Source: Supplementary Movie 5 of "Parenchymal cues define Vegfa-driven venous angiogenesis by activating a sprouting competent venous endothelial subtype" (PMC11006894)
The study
The authors use confocal imaging of living zebrafish embryos, mainly mutants with a Vegfa gain of function, to study how trunk vessels remodel and sprout, and test which signals and receptors are involved.

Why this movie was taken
It is the knockdown half of a pair; the companion movie shows flt1-/- without the knockdown. Here a flt1-/- mutant embryo was injected with a morpholino against aplnra, which encodes an Apelin receptor. The view is centred on a venous intersegmental vessel in the trunk. The reporters are Tg(-0.8flt1:RFP), red, marking arterial endothelial cells, and Tg(flt4:mCitrine), green, marking venous endothelial cells. Single panel, confocal time-lapse, 2 frames per hour, from 49 to 66 hours post fertilization (hpf; clock printed in the frame). Scale bar 20 µm.

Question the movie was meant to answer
With aplnra knocked down, how are the red-marked and green-marked endothelial cells arranged along the venous intersegmental vessel, and does this arrangement change over time?

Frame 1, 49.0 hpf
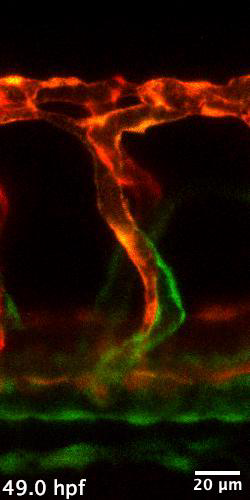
The trunk circulation here runs from the dorsal aorta through intersegmental vessels to the dorsal longitudinal vessel (DLAV), and back to the cardinal vein. From earlier work, every intersegmental vessel starts as an arterial sprout; around 1.5 to 2 days, flt4-positive sprouts from the vein join about half of them, which become venous. These veins therefore begin as composites, and their arterial-derived cells can later be displaced or move. Flt1 is a decoy that traps Vegfa, so its loss leaves more Vegfa available and favours extra sprouting. Knocking down aplnra asks whether Apelin receptor signalling is needed for cell rearrangement under that excess.

At 49 hpf the vessel is already a composite. RFP-marked arterial endothelial cells line the DLAV and continue far down the intersegmental vessel, whose paired walls around a dark core indicate a lumen in its upper part. mCitrine-marked venous cells occupy the base, where it descends toward the cardinal vein, and one extends dorsally beside the arterial cells to about mid-height, so the two populations overlap rather than meet at a clean border. Its bowed shape could be one wall of a wider lumen or a separate strand. A blunt, dim RFP extension off the upper vessel may be a sprout or an out-of-focus neighbour.

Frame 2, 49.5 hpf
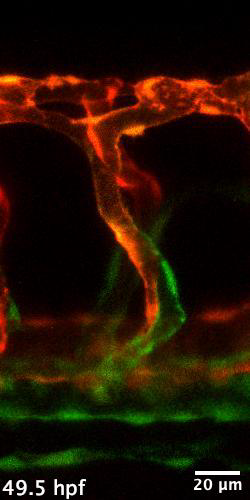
Over this half hour the arterial and venous populations hold their positions, while the arterial endothelium makes small adjustments where the vessel joins the DLAV. The RFP-rich strip crossing the upper vessel now reaches dorsally through the junction, and its lower end no longer runs continuously to the bright spot at the root of the side extension. An RFP-bright body on the underside of one DLAV branch has become more compact, and the opposite branch looks slightly wider. Probably these endothelial cells are shifting their cell bodies and thick borders around an open lumen, though a small focal change could contribute.

Lower down, the RFP-marked cells still end just above the venous base, and the mCitrine-marked cell keeps its bowed shape and its reach to mid-height. One interval is too short to say whether aplnra knockdown slows rearrangement. The dim side extension neither grows nor retracts, so it is not a rapidly changing protrusion, but it could still be a stable sprout or a neighbouring vessel.

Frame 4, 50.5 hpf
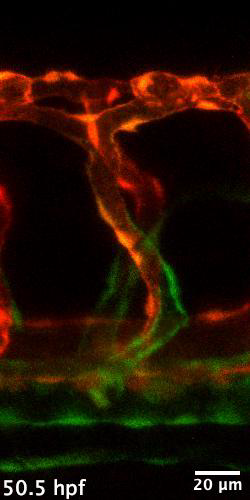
The arterial-derived lining of the middle of the vessel is being redistributed without a cell body moving. A thin strip of the same wall, dorsal to the thick RFP-rich body, brightens within the first half hour, so the marked wall seems to extend about 10 µm further dorsally. The thick body itself keeps its height to within about 2 µm. The strip carries mCitrine as well as RFP, so it is probably the edge of a second arterial-derived cell; in other fish with flt4:mCitrine and an arterial flt1 reporter, arterial cells carry both (PMC6294260). Below the body, the wall thins into a dimmer stretch that separates it from the RFP-bright patch near the venous base. The arterial population as a whole is not displaced, because RFP-marked cells still reach almost to the base.

The mCitrine-marked venous cell keeps its bowed shape and shows no clear dorsal advance, so the overlap persists. The side extension now shows two RFP-marked edges around a darker centre, with its inner edge traceable further ventrally. That suits a looped or lumenised vessel better than a thin sprout, but the faint neighbouring mCitrine strands also sharpen, so a focal shift may contribute.

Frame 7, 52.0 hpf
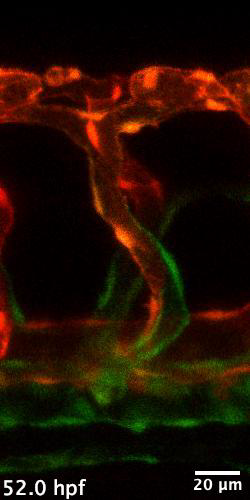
The vessel is now clearly a shared tube in its middle: the mCitrine-marked venous cell forms one smooth wall, the RFP-marked arterial cells form the wall opposite, and a dim lumen lies between them. Its bowed shape therefore fits a venous cell lining a wide lumen better than a separate strand. The lumen looks wider here, and fluid pressure with flattening of the cells could do this, though the focal plane may have moved slightly.

The arterial lining resolves into two thick regions. The mid-vessel body condenses as its ventral tail thins, but it holds its height; the strip above it, which carries both reporters, is now set apart by a dimmer gap and sits some 15 µm further dorsally along the same wall. These are probably two arterial-derived cells drawn out along the tube. RFP-marked cells still reach nearly to the venous base, although the wall between the mid-vessel body and the basal patch keeps thinning.

On the underside of a DLAV branch, an endothelial cell puts out short, changing spikes, probably filopodia, but no sprout follows. The side extension loses its ventral limb and looks more like a filled wedge, which weakens my looped-vessel reading.

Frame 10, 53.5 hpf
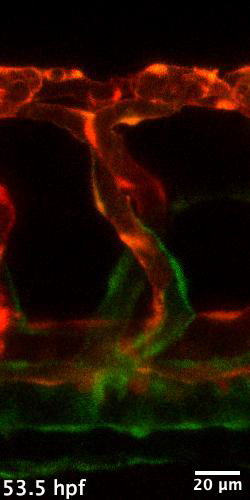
The arterial endothelium keeps reshaping within a boundary that does not move. The thick RFP-marked cell body at mid-vessel, which lay along one wall, now spreads across the tube toward the mCitrine-marked wall without gaining height, so it is probably turning or flattening around the lumen rather than migrating dorsally. RFP-marked cells still reach almost to the venous base, and the venous cell opposite makes no clear advance, so with aplnra knocked down the overlap has persisted for 4.5 hours.

The side extension now looks like part of this vessel. The faint wall separating it from the upper tube fades by the end, leaving a smooth, broad-based limb with a dark gap between it and the main vessel lower down. This revives a lumenised branch or loop over a solid wedge, although the neighbouring mCitrine strands also change sharpness, so a focal shift could create apparent continuity.

Under the DLAV branch, the endothelial cell loses its spikes and its edge smooths, so that activity was transient.

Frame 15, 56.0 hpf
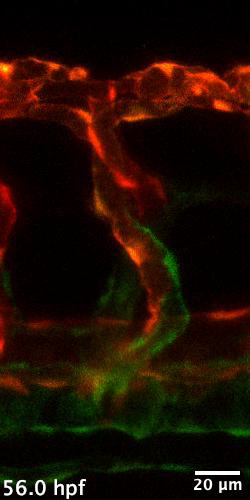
The arterial-derived cells are still changing shape inside a composite tube, but the arrangement of the two populations holds. The thick RFP-marked body at mid-vessel, which had spread across the tube, realigns along the wall opposite the mCitrine-marked cell and moves about 7 µm further ventrally along it, mostly in the second half of the interval. This ventral slide fits a cell body turning and shifting around the lumen better than migration toward the DLAV.

Higher up, the RFP-rich strip gradually lengthens ventrally until it again meets the bright root of the side extension, probably as an arterial cell stretches along the vessel. RFP-marked cells still reach almost to the venous base. The venous cell keeps its dorsal limit while its mCitrine gathers into a thicker spot on the wall, perhaps its cell body. So seven hours into this recording of the knockdown, neither population has displaced the other.

A faint wall between the upper tube and the side extension reappears early in the interval, so the continuity I inferred at 53.5 hpf was probably focal; an overlapping neighbour remains possible.

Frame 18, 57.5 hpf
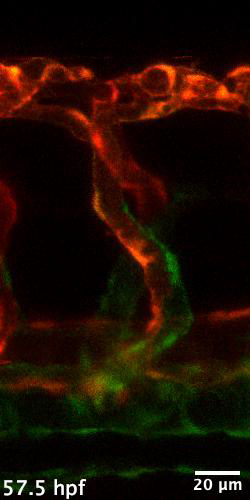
The mCitrine-marked venous endothelium now reaches higher on its side of the tube, the first sign that the boundary may be moving. Its thin upper edge lengthens dorsally by roughly 8 µm, appearing faintly by 57 hpf and brighter half an hour later, as the venous cell probably spreads along the wall. The arterial-derived cells are not displaced: RFP-marked endothelium still lines the opposite wall nearly to the venous base, and its thick mid-vessel body stays at about the same height. So the overlap lengthens slightly, although a focal change could also expose an edge that was already there.

Higher up, the RFP-rich strip retracts or thins away from the root of the side extension and condenses toward the DLAV junction, so the ventral lengthening I noted was reversible. The side extension keeps its paired edges without growing. Along the DLAV underside, an endothelial cell thickens around small dark spaces, perhaps vacuoles or lumen pockets, as a neighbouring wall sharpens into a ring. This suggests local reshaping around a lumen, not sprouting.

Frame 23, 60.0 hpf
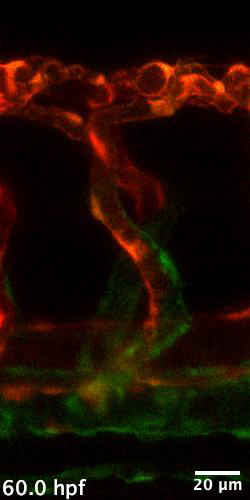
The composite vessel is holding its arrangement, and the venous advance has not been sustained. The upper edge of the mCitrine-marked cell stays near its new height until about 59 hpf, then thins and dims, leaving the bright part of the cell beside the mid-vessel bend. I read the earlier lengthening as a reversible spread, or an edge passing through focus, rather than a moving boundary. RFP-marked endothelium still lines the opposite wall nearly to the venous base, its lower stretch now a thinner, smoother line, probably because these cells have flattened against the lumen. Eleven hours into this aplnra knockdown recording, the arterial cells have not cleared the vein.

At the top, thin paired walls now run from the vessel into the DLAV branch, suggesting one open tube that passes alongside the side extension; this favours an overlapping neighbour over a true branch. Under that branch, the small dark space enlarges, then vanishes by 59 hpf as the endothelial cell becomes a compact body, so it was a transient vacuole or pocket, not a lasting lumen.

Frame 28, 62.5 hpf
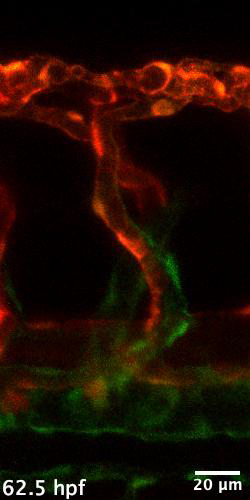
Venous endothelium is thickening just above the base. From 61 hpf the outer wall below the lower bend of the vessel, until now only a thin mCitrine line with diffuse patches nearer the cardinal vein, carries a compact bright body. It roughly doubles in brightness within an hour and sits about 6 µm short of the bend. A venous cell body moving up from the base would produce this, as would one condensing in place. The leading venous edge at mid-vessel does not advance.

Opposite, the thick arterial body spreads toward the mCitrine-marked wall, most clearly at 61.5 hpf, then realigns about 4 µm further dorsally, recovering more of its earlier ventral slide. RFP-marked cells still reach nearly to the venous base 13.5 hours into the recording.

The upper vessel settles into a single smooth tube. A thin wall becomes traceable up to the DLAV branch by 62 hpf and the side extension stops at it, which further favours an overlapping neighbour, while the slanting RFP-rich strip aligns along the wall opposite. Under the DLAV branch, the compact body rounds up. It has carried both reporters since 49 hpf, as expected of an arterial-derived cell (PMC6294260). Rounding can precede division, but no division is visible.

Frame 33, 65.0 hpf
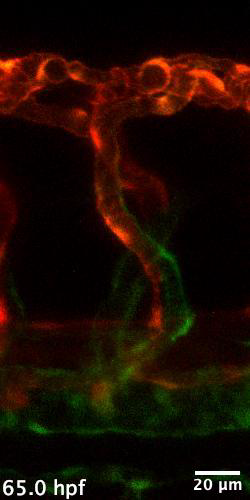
The vein's upper end is opening into a wider channel toward the DLAV while its arterial and venous cells keep their places. Where the vessel bends into the DLAV branch, two smooth walls separate over the first 1.5 hours and stay apart. The rounded endothelial body in the branch loses its round outline and becomes a single wedge spanning the branch, without splitting. That argues against division; it is probably reshaping around the lumen, although a focal shift could exaggerate the widening.

At mid-vessel, the upper body carrying both reporters, distinct since about 52 hpf, loses its separate outline from 64 hpf. The RFP-rich region below it spreads across the tube, then realigns along its wall about 5 µm further dorsally. This continues the slow dorsal drift of the last few hours, so it may be more than back-and-forth reshaping. The wall below it thins as RFP there falls by about a third while the DLAV keeps its brightness, but it still reaches nearly to the venous base.

On the opposite wall, the thick part of the upper mCitrine-marked cell shifts about 5 µm dorsally and the bright venous body below the bend edges nearly up to it. The fine leading edge makes no clear advance, so the overlap persists after 16 hours.

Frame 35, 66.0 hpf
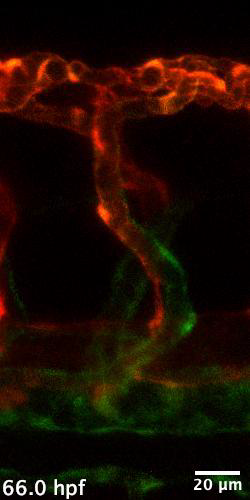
The RFP-rich region at mid-vessel jumps dorsally by about 12 µm, nearly all in the first half hour, to where the upper body carrying both reporters lay until about 63.5 hpf. Together with the drift since 62.5 hpf this makes about 16 µm in 3.5 hours, so directed movement toward the DLAV is now more plausible than back-and-forth reshaping. Total RFP over this part of the vessel barely changes, as expected if the body moved, but so fast a jump may also include brightening or overlap of the upper cell. The RFP-marked population still does not leave: a thin, dim wall connects this region to the bright patch just above the venous base, which stays in place. The venous bodies on the opposite wall hold their positions over this hour, and the fine dorsal edge fades.

Near the DLAV, the channel stays open, and the cell carrying both reporters changes from a wedge into narrower bright streaks along and across the branch, so it is still reshaping and has not divided.

After 17 hours, arterial and venous cells still share the vessel along overlapping walls. That fits Apelin receptor signalling helping venous cells advance and arterial cells clear the vein, but only comparison with uninjected mutants can test it.

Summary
In a vein that began as an arterial sprout, arterial-derived and venous endothelial cells share one tube and must sort out who lines it. From 49 hpf, RFP-marked arterial cells run from the DLAV almost to the venous base, while mCitrine-marked venous cells form the base and the opposite wall up to mid-height. By 52 hpf a lumen is clear between these walls, and the arterial lining resolves into two thick regions. The lower one slides about 7 µm ventrally between 53.5 and 56 hpf, returns by about 62.5 hpf, then shifts about 16 µm dorsally by 66 hpf, mostly in one jump after 65 hpf. The wall it leaves behind thins, yet arterial cells still reach almost to the base. A venous extension of about 8 µm at 57.5 hpf is lost by 60 hpf, and from 61 hpf a bright venous body sits just below the lower bend. Near the DLAV, brief spikes at 52 hpf produce no sprout, and from 62.5 to 65 hpf the channel widens. The side extension is probably an overlapping neighbour.

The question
With aplnra knocked down in the flt1 mutant, arterial and venous cells line facing walls of the lower vessel, with arterial-derived cells prominent above. This overlap persists for all 17 hours: RFP-marked endothelium still ends just above the base, and the venous leading edge keeps roughly the same dorsal reach. Change is slow and partial. The upper venous thick region rises by about 8 µm, the lower one comes to lie some 15 µm nearer the bend, and RFP in the wall between the arterial body and the basal patch falls by about two thirds while the DLAV stays as bright. Neither population replaces the other. In the flt1-/- companion, a venous body climbs about 13 µm in two hours (56 to 58 hpf), and RFP in the facing wall below mid-height becomes very faint by 66 hpf, though fading across that movie contributes. The pair therefore fits reduced venous advance and incomplete arterial clearance. One vessel of each cannot show that the knockdown causes the difference, or separate a block from a delay.

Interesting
First, the lower arterial endothelium stays put while the RFP-rich region above it shifts dorsally late in the movie. Cell bodies may move while their ventral attachments hold. In normal veins, arterial cells migrate up against the flow and leave (PMC6294260), so this could be clearance that starts late. Confidence is low to moderate, because the region lands where another arterial-derived cell lay and the two may overlap. Nuclear reporters and single-cell labelling would distinguish these.

Second, cells carrying both reporters lie at mid-vessel and under the DLAV branch from the first hours, and their mCitrine falls relative to RFP with time. Arterial cells with comparable reporters normally carry both (PMC6294260), so they are probably ordinary arterial-derived cells losing mCitrine rather than cells changing to a venous identity. Confidence is moderate; photoconversion and transcript staining would test it.

Third, mCitrine in the facing wall, nearly continuous at 49 hpf, is concentrated in two patches from about 61 hpf. The lower patch may be a second venous cell creeping up from the base, at about 1 µm per hour, far slower than in the companion. Confidence is low, since it could be different cells brightening in turn or a focal change. Junction and nuclear labels in full z-stacks would resolve it.

